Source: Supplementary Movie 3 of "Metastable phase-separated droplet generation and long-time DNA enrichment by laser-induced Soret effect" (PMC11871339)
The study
There are no cells here. The authors work with a water-based mixture of two polymers, dextran (DEX) and polyethylene glycol (PEG). The sample is the PEG-rich upper phase taken from a separated mixture of 6 wt.% DEX and 2.6 wt.% PEG. A focused 1064 nm infrared laser heats an ITO-coated glass surface locally; the temperature gradient draws in dextran (the Soret effect), and this is used to make DEX-rich droplets at chosen positions.

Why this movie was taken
To test handling of droplets already made this way, using the laser spot, and to learn about their physical state. Two laser-made DEX droplets are manipulated. Phase contrast, single panel, no fluorescent label shown; no DNA is listed for this sample. In this paper's phase-contrast images DEX-rich regions look dark. The field is a square 84.5 µm on a side (about 0.33 µm per pixel). Playback is stated as real speed (1X); the frame interval is not given and no clock is printed. The laser position is not labelled in the frames shown.

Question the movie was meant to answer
How do two laser-made droplets behave, in position, shape and number, when they are manipulated?

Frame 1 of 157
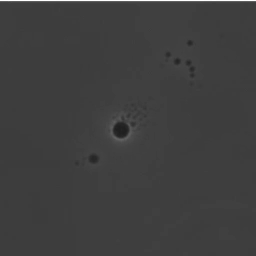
This is a cell-free liquid made of water, PEG and a little dextran. It was taken from the PEG-rich phase of a separated mixture, so it sits close to the limit at which dextran stays dissolved. Where the infrared laser warms the ITO surface, the temperature gradient draws dextran in, and once its local concentration passes that limit it separates as DEX-rich droplets, which look dark here. Interfacial tension should round a liquid droplet and let touching droplets fuse, whereas a gel or solid would keep its shape or stick without merging. Moving two droplets with the laser spot tests which of these they are.

At the start the two droplets are separate, about 13 µm apart. The larger, roughly 5.5 µm across, is sharply outlined and circular, as expected for a relaxed liquid, though a round outline alone does not prove fluidity. The other is about 3 µm across and softer-edged, probably slightly out of focus. Fine specks crowd one side of the large droplet, away from its partner. They are probably tiny DEX-rich droplets condensing from dextran-enriched fluid left by earlier heating: in the study's other movies such satellites appear around a droplet after the laser is switched off and vanish when it is on. Their one-sided trail may mark a path already travelled. Several 1–2 µm droplets farther off, also on that side, may be remnants of earlier heating.

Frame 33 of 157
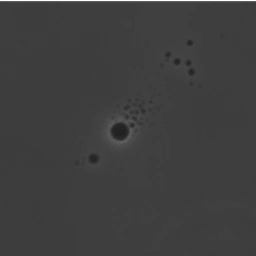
The dextran-rich phase is coarsening, and it behaves as a liquid. In the distant group, two neighbouring small droplets become one larger round droplet between their former positions, between frames 24 and 26. This is coalescence, driven by interfacial tension, and it supports fluidity in these droplets, though the two main ones have not yet been tested.

Beside the large droplet, the fine specks become darker, larger and more distinct while staying roughly in place, and a few close neighbours run together. That favours DEX-rich droplets growing in dextran-supersaturated fluid over inert debris, as happens after switch-off in the study's other movies. One speck against the large droplet fades away between frames 22 and 28, probably absorbed.

The large droplet holds steady at about 5.4 µm until frame 32, then in a single frame widens to about 5.9 µm and shifts roughly 0.4 µm toward its partner. The distant droplets keep their sharpness and contrast, so this is not a change of focus. So abrupt and local a change probably means that the laser has just been switched on at the droplet. The partner stays put, and the two remain separate, about 12.5 µm apart centre to centre.

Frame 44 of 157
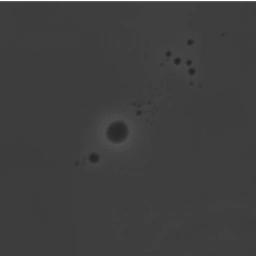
The large droplet is now probably at the centre of laser heating, and the small DEX-rich droplets beside it are disappearing. Those nearest it fade first, mostly by frame 37, and the loss then spreads outward. Some fade across a gap, which favours dissolution as heat shifts the balance or local dextran is depleted. One moves toward the large droplet in frames 38–41, paling as it goes, and is lost just before or at its edge, so it is attracted and may be dissolving too. Two survivors close together become one darker spot by frame 44, probably another coalescence.

The large droplet widens from about 5.9 to 7.1 µm, mainly before frame 37, while its body pales and its halo broadens. Distant droplets stay equally sharp, so defocus of the whole field is not the cause. In the study's other movies irradiated droplets also lose contrast, and a laser-grown one contracts abruptly when irradiation stops. The widening therefore probably reflects a swollen, less dextran-rich droplet, with thermophoretic supply or flattening possibly adding; roughly twenty 1 µm droplets hold too little to explain it.

It also moves about 0.9 µm away from the cluster, probably toward the centre of the laser spot, and looks slightly out of round. The partner and distant group barely change, so the effect is local, not bulk flow. Partner spacing is now about 11.6 µm, without contact.

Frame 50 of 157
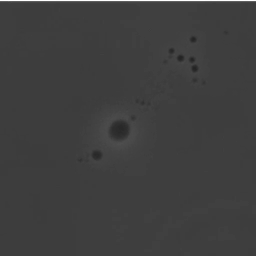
The heated region around the large droplet is now drawing in a neighbouring DEX-rich droplet across the gap between them. The dark survivor of the cluster closes from about 9.6 to 6.0 µm centre to centre, fastest after frame 46, against the drift of everything around it. This directed approach fits transport up the temperature gradient, perhaps helped by interfacial or surface-driven flow; random motion should not look so steady. The droplet also fades, so it may be dissolving or leaving focus. It has not yet touched.

The partner and distant droplets all shift about 1.4 µm together, keeping their arrangement, so the sample is probably being moved on the stage. The large droplet moves only about 1 µm, lagging toward its partner, as expected if a fixed laser spot partly holds it. Their spacing falls slightly, to about 11.1 µm. The large droplet does not widen further and may shrink slightly, arguing against continuing rapid growth; the remaining faint specks keep thinning out.

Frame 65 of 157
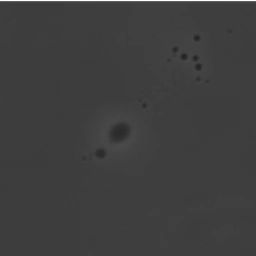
The large droplet is being both moved and deformed, as expected of a soft liquid with low interfacial tension. Up to frame 60 its partner and the distant droplets stay put, yet it travels about 1.2 µm toward the partner. That brings it back to within about 0.2 µm of the place in the field it held before the previous shared shift. A fixed laser spot is therefore the likely anchor: stage motion carries the droplet off the spot, and it is then drawn back. When everything else shifts about 1.3 µm together again, it lags once more, leaving the pair about 9.5 µm apart, still without contact.

The incoming small droplet reaches the large one's edge and vanishes between frames 50 and 53, just as the large droplet bulges on that side, so it probably fused, though dissolution is possible. Fusion alone should round up again, but the stretch grows and persists, reaching roughly 7.5 by 5.5 µm along the line to the partner. A sustained pull is likelier, from thermal flow, optical force or drag against the glass. Projected area changes little, favouring reshaping over growth.

The large droplet keeps paling, and now the partner pales too while the distant droplets do not, so heating probably reaches the partner as the gap closes. Farther back, two small droplets coalesce into one darker, round one between frames 60 and 61.

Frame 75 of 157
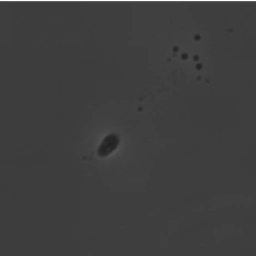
The two main droplets fuse, the direct test of their fluidity: two DEX-rich bodies become one, as in a liquid driven by interfacial tension. By frame 72 the large droplet has moved about 1 µm toward its partner and drawn out a tapered tip, with a faint bridge just visible. A thin dark neck joins them at frame 73, with centres about 7.7 µm apart, and by frame 75 it has widened into one smooth ellipse, roughly 9 by 5 µm. The slow step was the approach; once joined, the neck filled within two to three frames. The droplet has not yet become round, so relaxation is incomplete.

At frame 73 the large droplet abruptly sharpens, darkens and narrows, while distant droplets keep the same contrast and place. A focus change would have altered them too, so the laser was probably cut as the droplets touched; the study's switch-off movie shows the same sudden change. A small trailing droplet fits this: it advances nearly 2 µm toward the pair, then nearly stops after frame 74. Projected area falls by about 15–20% during fusion, consistent with contraction on cooling as well as with reshaping. Faint interior mottling by frame 75 may be small PEG-rich pockets, trapped at fusion or separating out as the droplet cools.

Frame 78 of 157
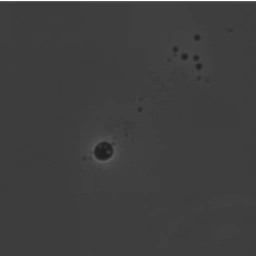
The fused droplet completes its relaxation: interfacial tension pulls the stretched body into a circle, as in a liquid rather than a gel that keeps its shape. It shortens from about 9 by 5 µm to 7 by 5.7 µm in one frame, then is nearly round, about 6.2 µm across, by frames 77–78. Projected area falls, but rounding into a sphere would roughly preserve volume. The far end retracts while the end toward the former partner barely moves, so the centre shifts about 2.6 µm and comes to rest within 1 µm of the partner's old position. Two freely floating droplets would meet near their centre of mass, close to the larger one and about 6 µm from here. The small partner was therefore probably held to the glass and drew the larger one in; a residual pull is less likely if heating has stopped.

Three pale round inclusions become distinct inside, clear from frame 76, probably PEG-rich droplets, while fine dark specks emerge in the fluid just vacated. In the study's switch-off movie (a sample that also holds DNA), the same pair of changes follows laser switch-off in a single droplet that never fused. This favours both phases demixing further on cooling, though fluid trapped at fusion may contribute. The trailing droplet and distant group stay put, consistent with the attraction having ended.

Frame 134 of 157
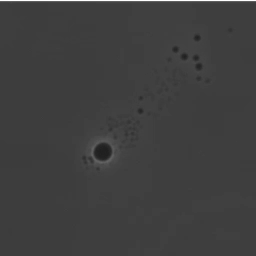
The merged droplet has settled into a stable, relaxed state, while the dextran-enriched fluid along its route keeps condensing into droplets. It stays circular, about 6 µm across, and essentially still. The pale inclusions fade over frames 79–81 and are gone by frame 82, as expected if PEG-rich pockets reached the surface and joined the outer phase, or dissolved; either fits a liquid interior.

Around it, specks darken, enlarge and multiply mostly in place, slowly compared with fusion. They form a band back toward the distant group, plus a small cluster on the former partner's side. This supports a dextran-rich wake of laser heating demixing on cooling, as in the study's other movies after switch-off. The specks regrow where others vanished earlier, so heating or local depletion probably suppressed them.

One speck touching the large droplet fades in place between frames 103 and 106, while its outer neighbours, already present, do not shift. That fits absorption into the large droplet better than displacement, though dissolution is possible. The others remain distinct, and the trailing droplet shifts only about 0.6 µm, so long-range attraction has largely stopped. No measurable ripening into the large droplet appears.

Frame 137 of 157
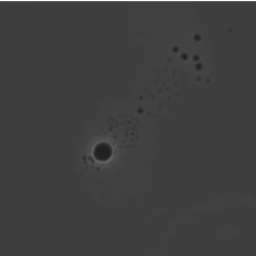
The system is essentially at rest over these three frames. The merged droplet stays circular, about 6.2 µm across, and does not move, as expected of a liquid droplet that has minimised its surface and is no longer being pulled. The trailing droplet and the distant group hold their positions too, so there is no sign of renewed laser-driven attraction.

Only the smallest DEX-rich droplets shift, by a few tenths of a micrometre and in no shared direction; this is probably Brownian jitter. Those on the former partner's side lie almost against the large droplet and against each other, yet remain distinct, whereas the main pair filled its neck within about two frames of bridging. This does not argue against fluidity: small droplets that overlap in projection may sit at different heights, or a thin PEG-rich film may still separate them. Any further growth or ripening is too slow to detect here.

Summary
This cell-free PEG/dextran fluid lies close to demixing, so local heating that draws in dextran can create DEX-rich droplets, which interfacial tension then rounds and merges. No clock is given, so times are frame numbers. At frame 1, droplets about 5.5 and 3 µm wide sit about 13 µm apart, and specks are growing beside the larger. At frame 33 the larger abruptly widens, then pales, and nearby small droplets fade or are drawn in; this probably marks the laser being on. Until frame 72 it approaches its nearly stationary partner, partly by staying near one place in the field while the rest of the sample shifts, probably with the stage, and it becomes stretched. A neck joins the pair at frame 73, just as the droplet sharpens and darkens again, probably because the laser is cut. An ellipse forms by 75, and the droplet is nearly round by 77–78. Pale inclusions inside it are gone by frame 82. The droplet then rests, about 6 µm across, to frame 157, while small droplets accumulate along its path; two of them beside it coalesce at about frames 142–143.

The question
The movie answers this clearly for position, shape and number, and partly for mechanism. The larger droplet moves to its partner (frames 33–72) and deforms without breaking (frame 65). The two become one (frames 73–75), which relaxes to a circle (frames 76–78) and stays so. Neck filling and rounding within a few frames show liquid behaviour and argue against a gel or solid; laser-driven fusion of larger dextran droplets has been reported before (PMC4390863). The final width roughly matches the two starting volumes combined, if both were spheres, within measurement error. Laser timing is inferred: the study's other movies show the same paling under irradiation and the same sharpening at switch-off, and unchanged distant droplets exclude a focus change. Whether optical force, heat-driven flow or thermophoresis pulled the droplet, and the viscosity and interfacial tension, cannot be determined without laser position, logged timing and frame interval.

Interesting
1. Pale inclusions appear inside the fused droplet at frames 75–76 and are gone by 82. In the study's droplet-generation movie, which also contains DNA, similar inclusions appear at laser switch-off in a droplet that never fused, so PEG demixing on cooling is the likelier origin; trapping at fusion could add. Labelled PEG, with DNA-free droplets switched off with and without fusion, would separate these.

2. Specks vanish near the moving droplet (frames 33–50), then multiply along its path (frames 78–134). The study's on/off movies show the same reversal, so dextran left supersaturated probably condenses on cooling. I am fairly confident of this; whether heat dissolves the specks or the large droplet depletes their dextran is open. Labelled dextran, temperature mapping and logged laser switching would test it.

3. During rounding, the far end retracts while the partner's end barely moves, and the merged droplet settles within 1 µm of the much smaller partner's site, about 6 µm from where free droplets would meet. Glass adhesion of the partner is the likeliest cause; a residual pull is less likely if the laser was off. Repeating the fusion on passivated glass with the laser shuttered at neck formation, with side-view imaging of contact, would distinguish them.

